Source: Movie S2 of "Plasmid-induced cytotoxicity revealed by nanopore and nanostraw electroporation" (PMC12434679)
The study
The authors deliver GFP plasmids into clonal beta cells (rat insulinoma INS-1 832/13) by mild electrical pulses through nanopore or nanostraw membranes, and compare delivery just after the pulses with GFP expression and cell counts 48 h later.

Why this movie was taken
To follow cells after treatment. If S2, they were transfected on alumina-coated nanopores, resuspended and seeded in a 24-well plate (7300 cells/cm2), so they sit on the well, not on the membrane. Companion movies show untreated, nanostraw and no-plasmid conditions. Label-free phase holographic microscopy, shown as a tilted 3D surface: colour is height in µm (yellow-orange low, dark red to white higher; scale -1.7 to 28.2). Scale bar 200 µm. Imaging began about 45 min after seeding; one image every 20 min for 50 h. The stage moves between wells.

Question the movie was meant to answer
How do the cells behave on the well surface over the two days after the treatment, in attachment, movement, division and number?

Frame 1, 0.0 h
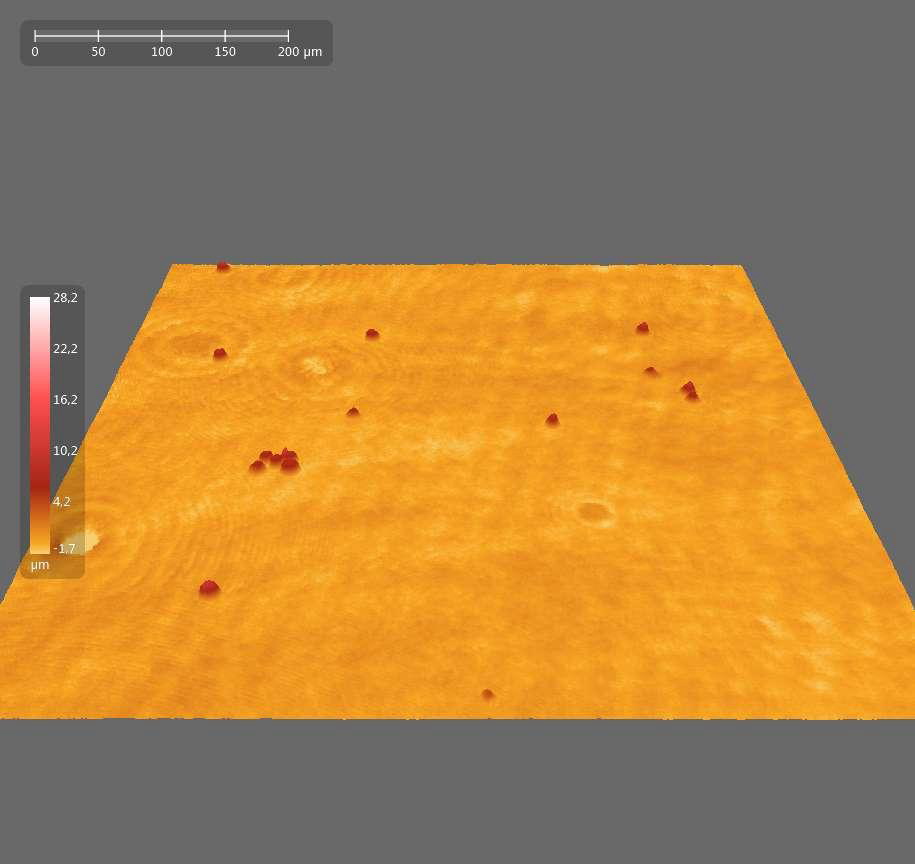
These are INS-1 832/13 cells, a rat insulinoma line that keeps the beta cell's glucose-stimulated insulin secretion and, unlike most beta cells in an adult islet, divides readily. They are adherent: after being resuspended, a cell must bind the well through integrins, spread by pushing actin-rich protrusions outward, and rebuild cadherin contacts with neighbours before it can grow and divide normally. No label confirms the treatment; the movie's place in the published set points to polycarbonate nanostraws rather than nanopores. In either case the cells have been through electrical pulses that briefly permeabilised the membrane, so they must have resealed it and restored their ion balance. The movie tests whether they can then attach, move and multiply; it carries no GFP readout.

About 45 min after seeding, the cells have settled but barely spread. Roughly fifteen stand as compact, steep domes, mostly around 5–10 µm in apparent height, with no visible flat skirt or protrusions. This height is derived from phase, so it reflects cell density as well as thickness. Most sit alone, with one pair and one group of about five or six, which probably landed as an incompletely dissociated clump, since there has been little time to migrate together. A few small, low bodies could be small cells, dying cells or debris. Rounding alone cannot separate healthy, freshly seeded cells from damaged ones; spreading will.

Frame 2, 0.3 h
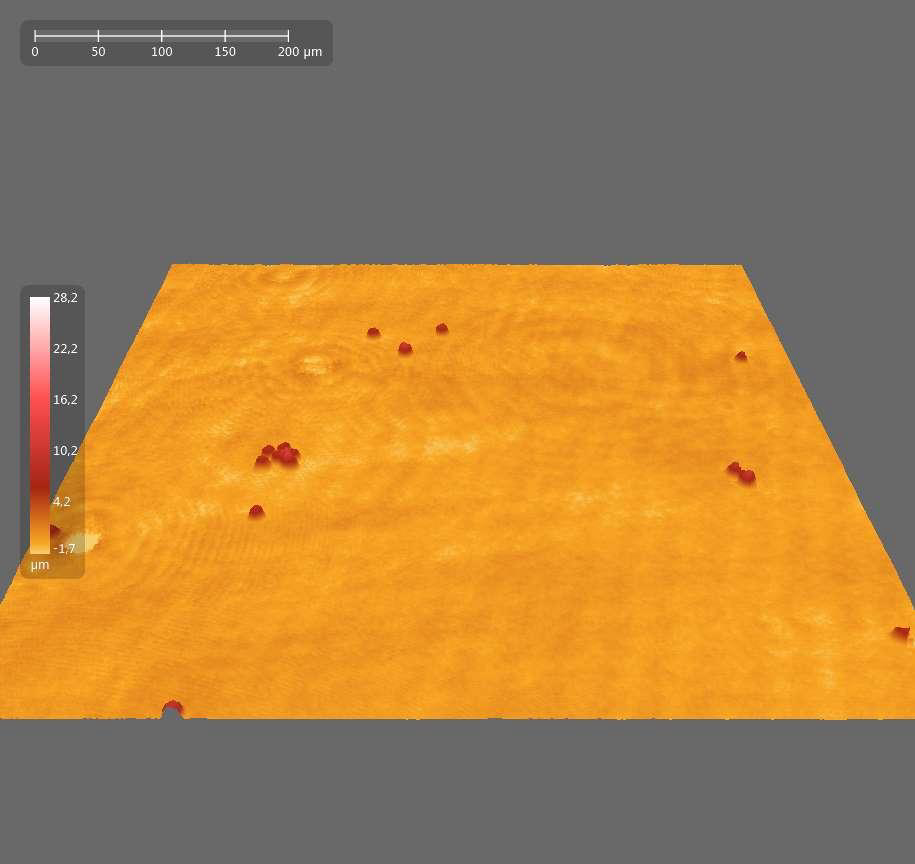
Most of these cells are resting on the plastic without yet being anchored to it. In one 20-min interval, nearly all the single cells seem to have left their places or been replaced by others, with apparent displacements of tens of micrometres or more. Epithelial-type cells usually crawl well below 1 µm/min, and these have no visible protrusions, so medium stirred by the stage moving between wells is probably carrying them passively. Individual identities are therefore uncertain: the pair now nearer the viewer may be the earlier pair, drifted together, or a different one.

The clump stayed within a few micrometres of its position, and one single cell behind it appears to have held too, so a simple shift of the field cannot explain the rest. The clump probably has its first integrin contacts, although greater weight could also hold it. Its cells sit slightly closer together with a higher peak, consistent with cadherin adhesion or mere resettling. About fifteen cells remain in view, but with this drift the count says little about survival.

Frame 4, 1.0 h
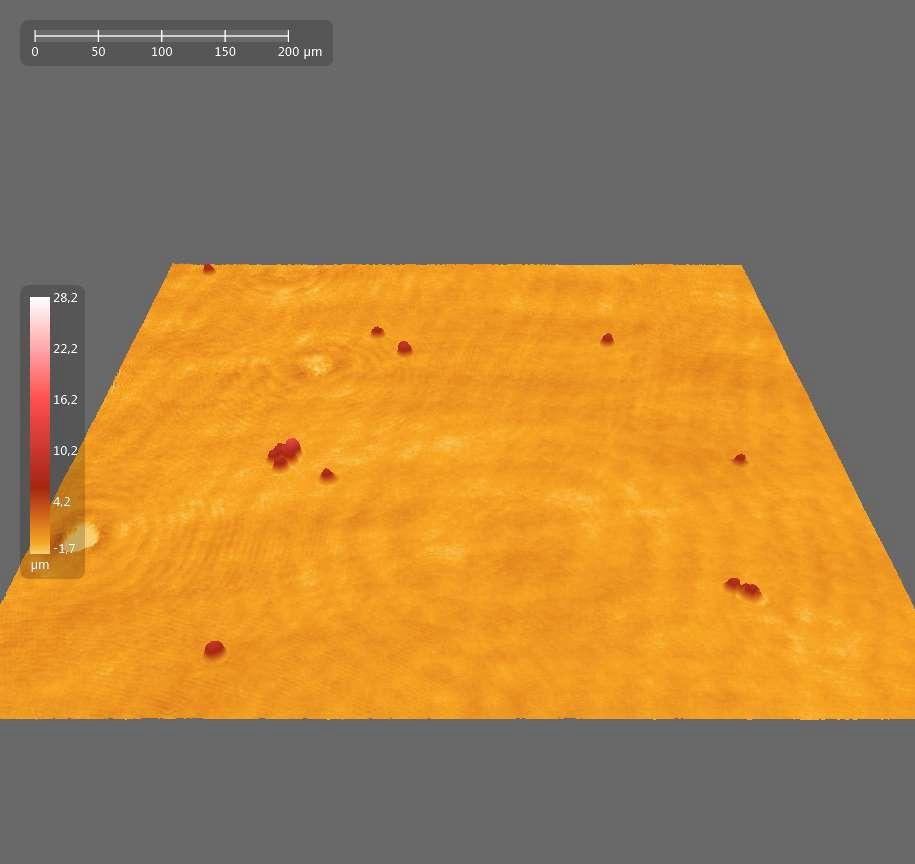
The first individual cells now seem to be anchoring, while most are still loose. Two single cells behind the clump stay within a few micrometres of the same spots over these 40 minutes, whereas the other singles and the pair near the side edge vanish, appear or turn up tens of micrometres away. Such a mix suggests cells are crossing the threshold of stable integrin binding one by one. The two held cells remain domed with no visible skirt, so holding on evidently comes before spreading.

The clump also holds its place, and it tightens. Its outlying cells are drawn in, outlines merge and its peak rises, now in three successive images, which makes cadherin adhesion with cortical tension more likely than chance resettling. A cell riding up on its neighbours could also raise the peak. The single cell now beside it may have drifted in or come loose from it. With so many cells still mobile, small changes in number cannot be read as death or division.

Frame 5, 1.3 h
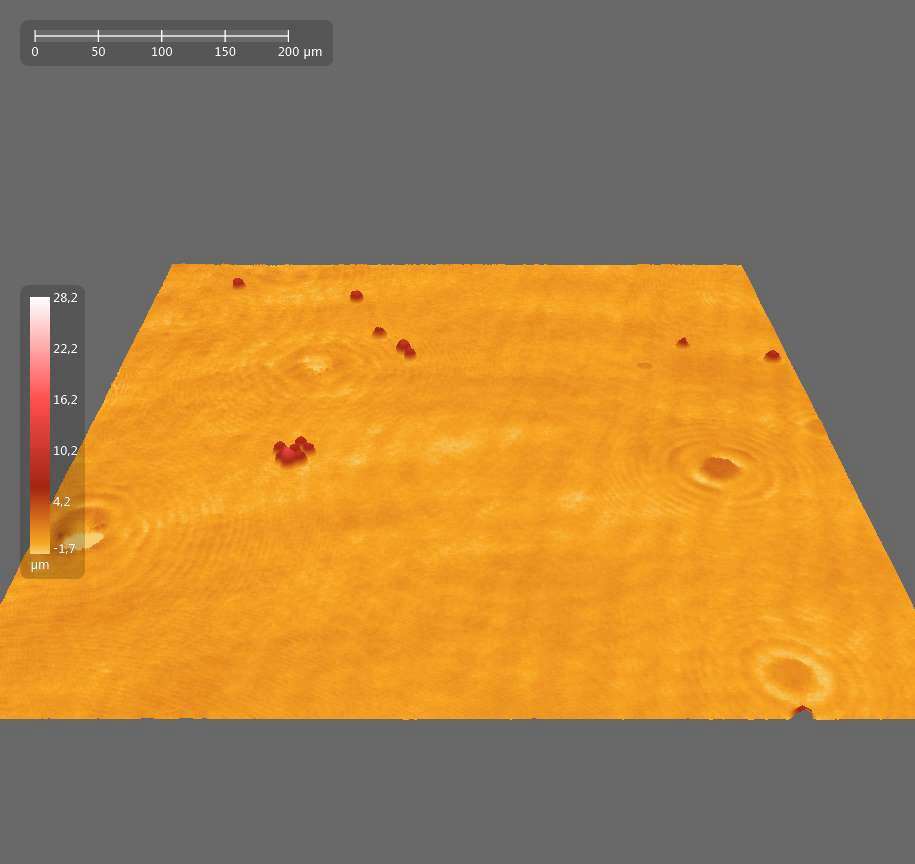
The anchored cells are now separating clearly from the loose ones. The two single cells behind the clump keep their places for a third interval, which strengthens the case for integrin attachment, while the other singles and the pair nearer the viewer have gone or been replaced. One anchored cell now has a smaller body against its side. A drifting cell caught by cadherin contact is likeliest, since no mitotic rounding or separation was seen, but division or a large bleb cannot be excluded.

The clump stays put, but its cells have rearranged: the highest point has shifted toward the viewer, and smaller domes stand out around its rear. The single cell beside it is gone and may have joined. This weakens my earlier reading of steady tightening; the contacts still seem loose enough for cells to roll over one another. The new ringed patterns are probably out-of-focus material above the plate, not spread cells; no cell yet shows a flat skirt.

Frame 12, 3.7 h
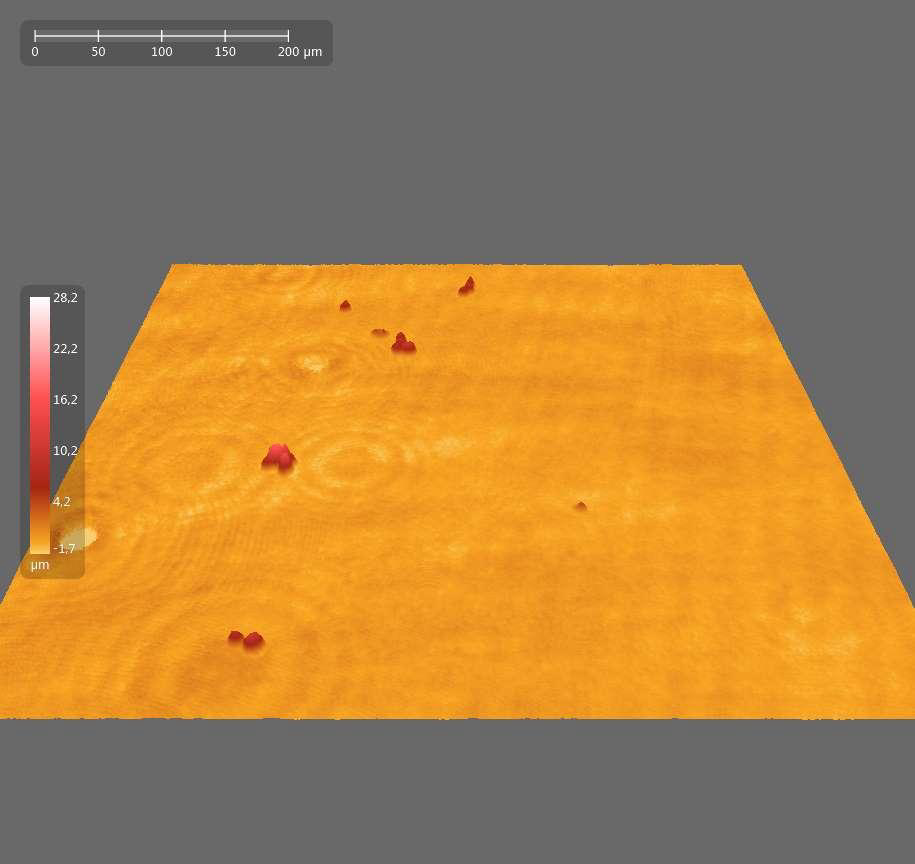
The attached cells are now gathering into small aggregates, while one seems to be failing. The anchored cell nearest the far edge of the pair behind the clump sinks steadily from a dome to a low cap without leaving its place. Spreading would widen a sinking cell, but its footprint does not grow and if anything shrinks, so loss of cell contents through a leaky membrane, probably in a dying cell, explains it better than lamellipodia too thin to resolve. Its anchored neighbour gains company and becomes a group of about three by 1.7 h, and a second small cluster holds near the far edge from about 2 h. Drifting cells caught by cadherin contact are the likeliest source, as no division is seen.

The clump's outlying cells merge into a taller mound, peaking above 15 µm by 2.7 h. This restores the tightening I had doubted: cell–cell cohesion seems to outcompete adhesion to the plastic, with some cells probably stacked. Other cells still come and go, including a row of three seen only at 3.3 h, so the sparser field does not show death.

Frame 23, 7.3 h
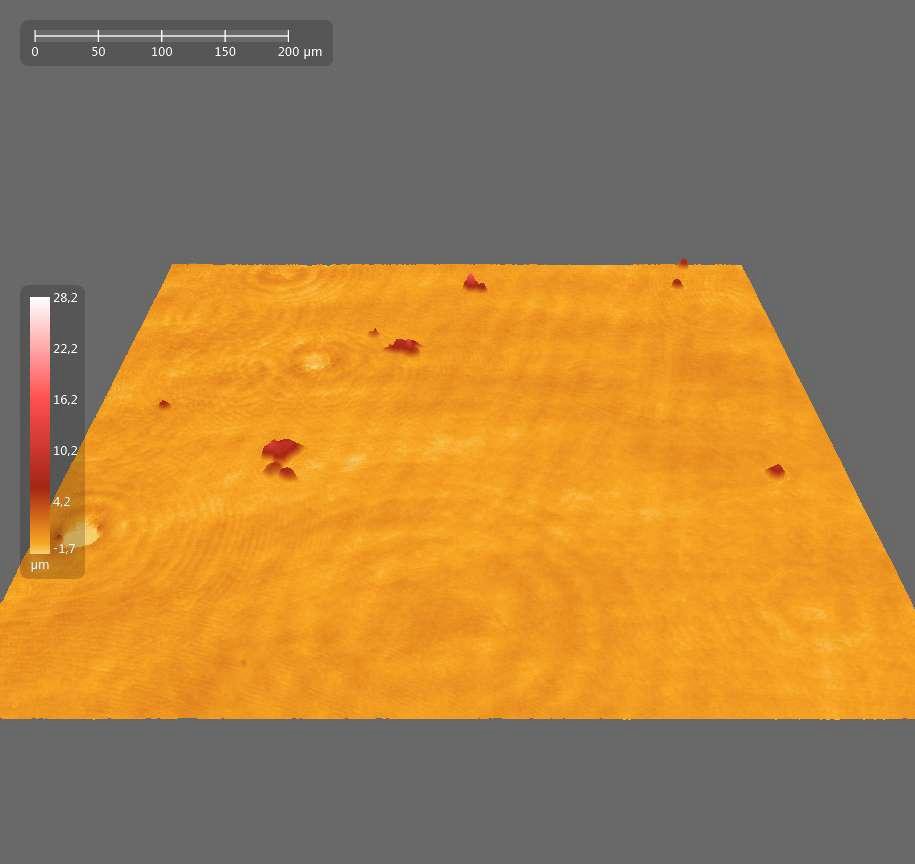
The balance in the attached groups is shifting from cell–cell cohesion toward adhesion to the plastic. The clump first tightens into its steepest cone, over 15 µm, at 4.3 h, then lowers and broadens by 5.0 h. From about 5.7–6 h two low cells emerge on the viewer's side, and by 7.3 h they stand almost clear of a flatter main mass with tapered edges. The group of three behind it also sinks and widens, with pointed margins by 6.7 h. Integrin contacts, probably on adsorbed serum proteins, now seem to give actin protrusions enough grip to pull cells down and outward. The clump briefly peaks again at 6.7–7.0 h, so the change is not smooth.

Two more single cells are anchored, holding their places from about 5 h, though still domed; the pair nearer the viewer has gone. The low cap beside the group of three shrinks abruptly by 4.7 h to a small remnant, which strengthens the reading of a dying cell. No division is clear.

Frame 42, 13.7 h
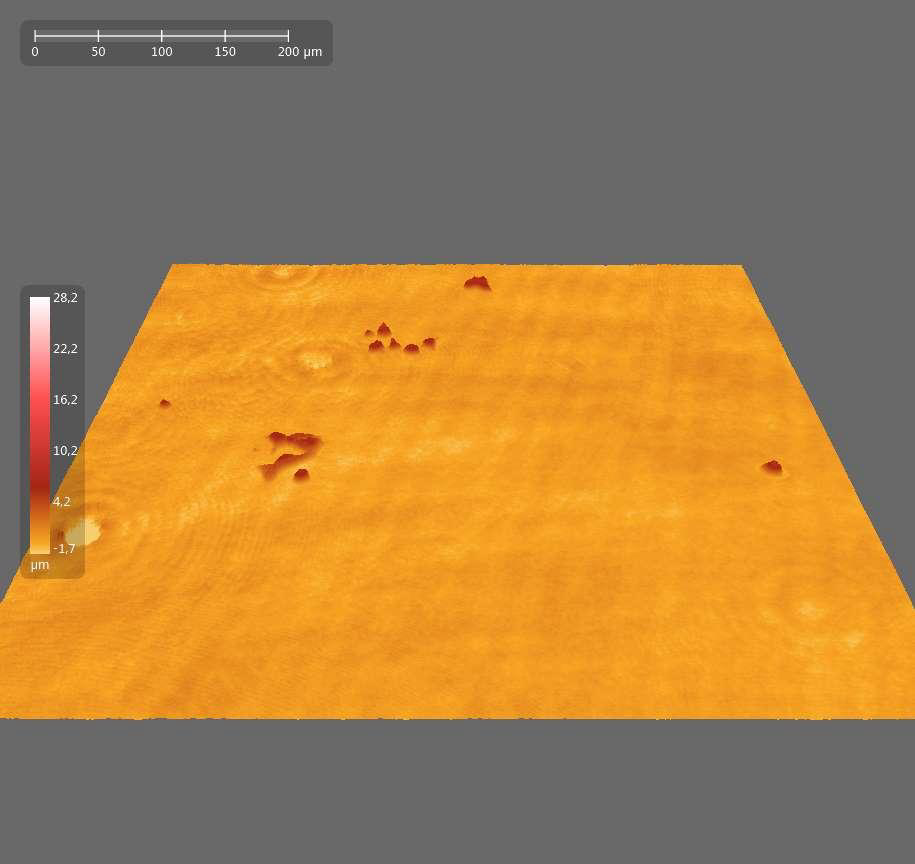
The attached groups are now opening out: cells spread and crawl on the plastic instead of piling on one another, which supports the shift toward substrate adhesion. The clump sinks and broadens by 9.3 h, then separates into strands. One of its two front cells stretches a tapered process back toward the main mass at 11.7 h, and by 12.7 h the two are joined around an open gap, while the other stays domed and apart. Such shapes need actin-driven protrusion with integrin grip at the ends, and the joins suggest that cadherin contacts persist.

The group behind scatters more fully. One cell leaves it by 9.0 h, and the rest resolve into separate domes between 12.7 and 13.7 h, perhaps recoiling as contacts broke. A full-sized cell stands beside the remnant from 10.0 h and stays; because it is absent 20 min earlier, it probably drifted in and gripped rather than crawled. More bodies are countable, but unstacking could explain part of this; division is possible yet not seen.

Single bodies that appear for only one image at 9.3, 9.7, 11.3 and 11.7 h show that some remain unattached, perhaps damaged.

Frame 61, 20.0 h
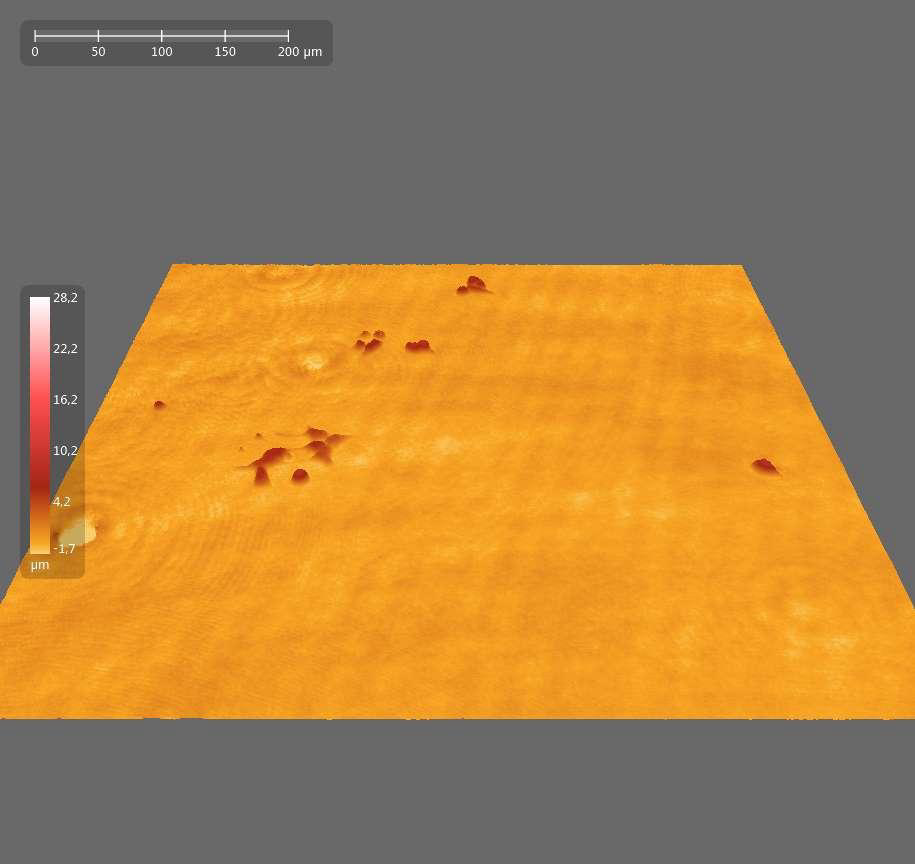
The attached cells are shifting from spreading within groups to pulling apart, while keeping or remaking some contacts. In the former clump, the rear mass divides into two lobes by 14.7 h and the bridge around the gap thins. By 18.0 h it has parted into a front and a rear set, and by 20.0 h thin processes taper outward from both. Outward actin protrusion with integrin grip, plus myosin contraction, would stretch and break weak cadherin contacts in this way.

Contacts can also re-form: in the group behind, two cells join by 14.7 h, separate at 19.0 h and touch again at 20.0 h, so that split need not be a division. The far-edge cluster is compact at 15.7 h, then shows two or three lobes. Mitosis is possible, but unfolding of a small aggregate fits as well.

The lone cell near the side edge now has a tapered end, whereas the clump's front cell stays domed, attached but not visibly spreading. No clear growth in number is seen yet.

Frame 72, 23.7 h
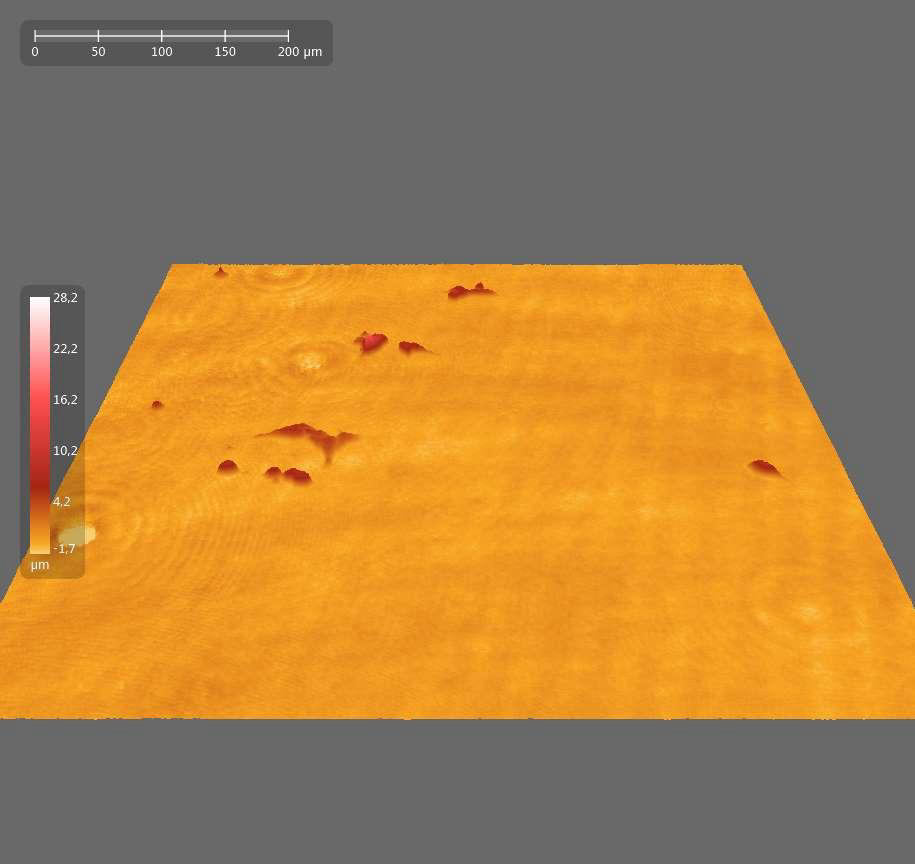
The attached cells keep trading neighbours, and the group behind gains cells from the medium. In the former clump, the parting at 18 h was not final. One front cell stretches a bridge to the rear set by 21.3 h, lets go of the front cells by 21.7 h and rounds up as a taller lobe on the rear mass at 22.0–22.3 h, consistent with released front contacts and recoil under myosin tension. Three front domes stay behind. The lobe then sinks, and by 23.7 h the rear cells are a low sheet with long tapered processes, consistent with renewed spreading. The domed front cell gains a touching neighbour by 22.7 h, most likely one that crawled over.

In the group behind, a steep body well above 10 µm appears within one interval, at 22.0 h, next to resident cells that are still separately visible. The group's projected area more than doubles in that step and stays high, more than stacking or mitotic rounding of the residents should give. Capture of a floating cell or small aggregate fits best; it merges with them by 22.7 h, and its peak persists to 23.7 h. The neighbouring pair and the far-edge cluster extend tapered ends. No division is certain.

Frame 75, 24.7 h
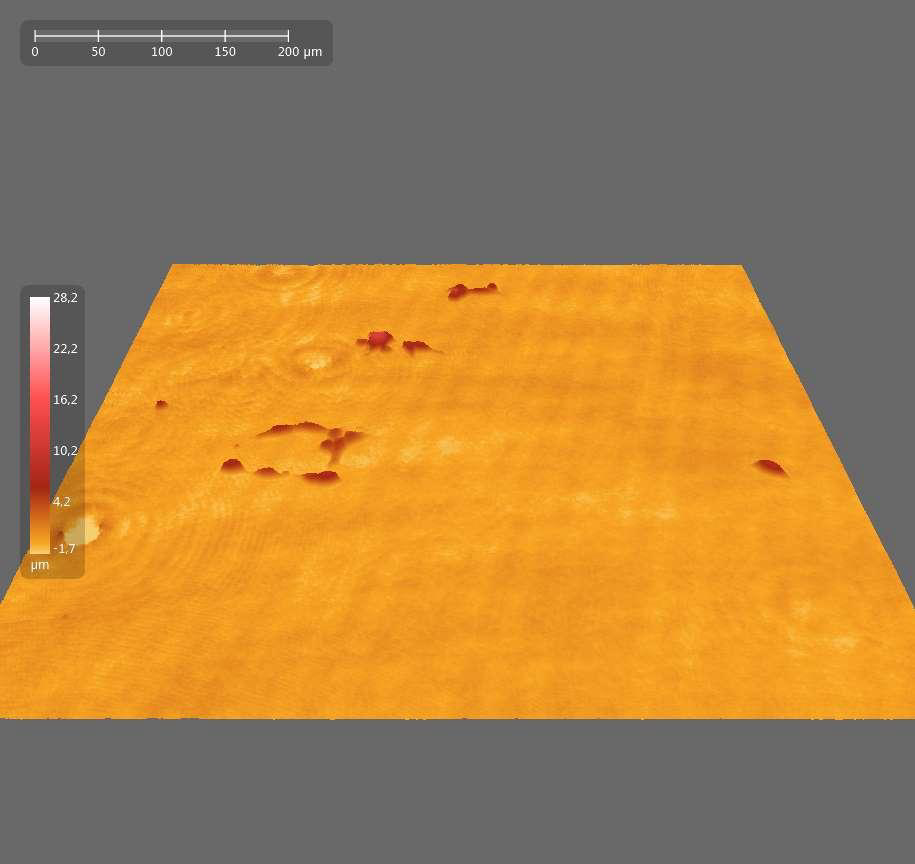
The attached cells are now spreading and crawling apart as individuals, with contacts thinned or broken rather than lost all at once. The front pair touching at 23.7 h separates progressively. One cell flattens and shifts toward the domed neighbour, while the other elongates and moves the opposite way, leaving a thin trace in the gap, probably a retraction fibre. The larger move is roughly 15 µm in an hour, plausible for integrin-based crawling and too steady for passive drift. In the rear sheet, a cleft deepens between a long, low strand and a branched cell with several processes, though they may still touch.

The far-edge cluster stretches into two lobes joined by a narrow bridge. This could be late cytokinesis, but without preceding rounding, crawling apart fits better. The tall peak in the group behind persists over lower, spread cells, which supports stacking over mitosis.

Single bodies appear briefly at 24.0 and 24.3 h and then vanish, so some cells or debris remain unattached after a day.

